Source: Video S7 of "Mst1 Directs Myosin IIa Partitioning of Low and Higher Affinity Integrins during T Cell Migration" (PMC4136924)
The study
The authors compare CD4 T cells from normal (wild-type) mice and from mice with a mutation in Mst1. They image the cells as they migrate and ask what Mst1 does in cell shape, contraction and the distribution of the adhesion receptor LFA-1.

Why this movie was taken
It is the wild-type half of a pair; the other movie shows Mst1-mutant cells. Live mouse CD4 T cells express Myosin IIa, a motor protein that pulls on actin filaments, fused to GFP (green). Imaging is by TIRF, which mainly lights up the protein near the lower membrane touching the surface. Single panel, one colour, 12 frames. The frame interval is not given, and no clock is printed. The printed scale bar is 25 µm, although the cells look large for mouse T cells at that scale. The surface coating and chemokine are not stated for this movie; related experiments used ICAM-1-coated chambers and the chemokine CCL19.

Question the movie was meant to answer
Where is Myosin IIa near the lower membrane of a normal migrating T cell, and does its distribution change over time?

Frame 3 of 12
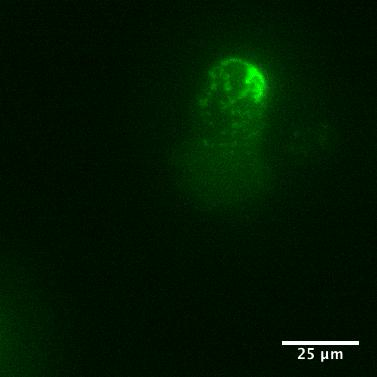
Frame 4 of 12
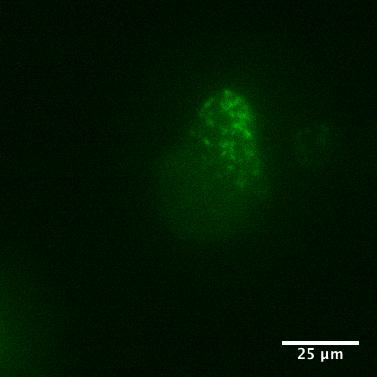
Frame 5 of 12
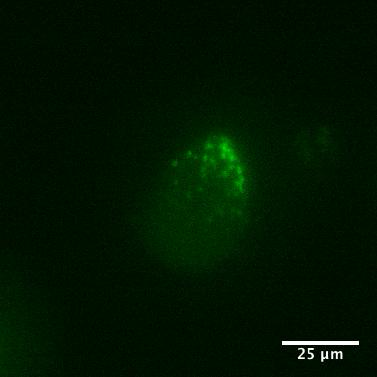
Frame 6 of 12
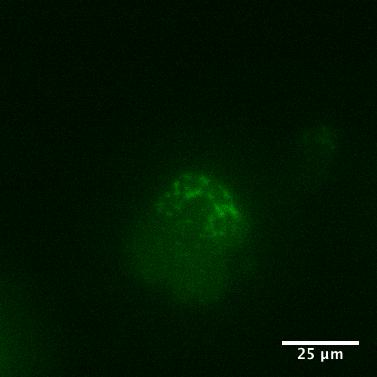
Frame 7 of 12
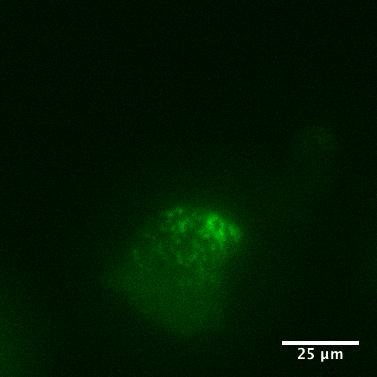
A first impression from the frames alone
Myosin IIa clusters hold their place on the surface and brighten as the rear reaches them. Seen: the rear margin steps forward, yet many matchable puncta keep nearly the same surface position between neighbouring frames and are brighter once they lie at the rear. The pattern fades within about two frames, so it does not look like a permanent coating feature. Inference: the rear motor cap is rebuilt from sites fixed relative to the substrate, perhaps cortex coupled to adhesions, and is not carried along with the cell. Established: myosin filaments can assemble on cortical actin, and adhesion-coupled actin can be stationary relative to the surface. TIRF also brightens when membrane settles closer, and matching by eye in a dense mesh can produce chance overlaps.

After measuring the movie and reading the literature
Motor clusters stay put as T cells pass
In two crawling mouse T cells, one normal and one mutant, clusters of the motor protein Myosin IIa mostly stay fixed to the surface while the cell moves past them, but whether they really gain motor protein when the rear arrives is not shown.

The half of this finding that concerns brightness did not survive its control; the half that concerns position mostly did.

A crawling T cell pulls up its rear with Myosin IIa. Does the bright rear cap travel with the cell, or does the rear arrive at clusters already lying on the surface? In the wild-type cell the fine cluster pattern matches best at zero surface shift in 6 of 11 neighbouring pairs, and beats random shifts in 9 of 11. Averaged over ten pairs, the match is 0.41 at zero and at most 0.13 far away. It is poorer at the cell's own displacement in 11 of 11. Five pairs match best elsewhere, and in three of them, 5->6 to 7->8, the best shift is close to the cell's displacement, so a carried outline or partial carriage is possible there; two of the three are no better than chance. Background noise is uncorrelated, so this is not a camera or compression imprint.

The one moving cell in the Mst1-mutant movie is clearer. Linking clusters at fixed surface position gives 28 tracks of five frames or more; linking them in the moving cell's frame gives none, and shifted controls give at most one. Tracked clusters moved a median of one pixel while the rear closed by 46. So position is fixed in 2 of 2 moving cells, one of each genotype.

Brightening: 16 of 17 matched clusters brightened in wild-type frames 3-9, about 1.85-fold, but the floor between them rose about 1.5-fold and the excess is marginal (p=0.035). Forced photometry did not rise in 1->2, 2->3 or 11->12. In the mutant cell the 28 tracks brightened no more than their floor (p=0.23). That excess did not differ from two near-stationary cells (p=0.19, 0.88), and the gain did not follow how far the rear had closed in (p=0.29). Closer membrane or general brightening explains this at least as well as new myosin. Fading within two frames cannot be tested, because the overlap is lost.

What is seen is surface-fixed position. What holds the clusters is untested: there is no membrane, actin or LFA-1 label and no frame interval.

The source paper reports sparse midbody clusters and rear enrichment, with stills in Fig. 4B, but no tracking. The nearest opened paper states that Dictyostelium cortical actin and myosin II stay stationary relative to the substratum during movement. What is left is a measured T-cell example of a known behaviour, from two cells. A membrane marker and photobleaching would decide whether clusters gain myosin.

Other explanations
1) Chance overlap in a dense mesh: excluded for the movie as a whole, not for 5->6 and 6->7. About 0.02.
2) Camera, compression or coating pattern: background uncorrelated; coating not tested directly. About 0.03.
3) Clusters carried with the cell: lower at the cell displacement in 11 of 11 S7 pairs and 0 long tracks in S8; but best shifts near that displacement in 5->6, 6->7, 7->8 allow a carried cap outline or partial carriage in those frames. About 0.1.
4) Slow flow of up to about 3 px per frame: not excluded; the near-zero search radius itself caps the measured offset. About 0.1, and compatible with the main reading.
5) Brightening is TIRF height change or general cell brightening: floor rises 1.5x in S7; in S8's moving cell amplitude rose log2 +0.58 and floor +0.46, excess p=0.23. Against the two near-stationary cells, excess over floor did not differ (p=0.19, 0.88), and gain did not track how far the rear closed in (rho=0.21, p=0.29). About 0.6 as the main cause.
6) Selection of puncta detectable in both frames: contributes; the all-pixel null for forced photometry in 3->4 to 8->9 is 11-14 against measured 13-19.

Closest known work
PMC12849310 (opened), nearest: Dictyostelium. Its background states that cortical actin and myosin II filaments remain stationary relative to the substratum during cell movement. Same: surface-fixed ventral myosin. Differs: amoeba; its bleaching test in detached cells has filaments dimming at the posterior. Left as new: a measured example in two mouse CD4 T cells, including one Mst1 mutant.
PMC11643633 (passages opened): NMIIA at the rear/soft side of dHL-60 and T cells, and actin flow slower on stiff substrate; no punctum tracking in the passages read.
PMC13503823 (passages opened): retrograde actin flow and myosin IIA activity in T cells; no stationary myosin clusters in the passages read.
PMC4136924 (source, opened): rear enrichment only.
From memory, untested: Svitkina 1997, fish keratocytes, myosin clusters stationary on the surface and enlarging toward the cell body, possibly the closest precedent. The id tried was not in the collection; searches did not find it.

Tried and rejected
Lag-2/3 matching in S7: too little overlap. Rear-to-front contrast profile: unusable, gave inf. First S8 tracking: rear clipped by my crop in frames 11-19, so its rear-closing value and its null correlation (rho=-0.08, p=0.63) were replaced by frames 19-36, which are also null. Raw global maxima of r favour small-overlap map edges, so the overlap-weighted score was used. My earlier '0-3 px residual' was capped by the search window and is not a measured limit. Wild-type versus mutant persistence (lag-1 r 0.41 against 0.83) not interpreted: frame intervals unknown.

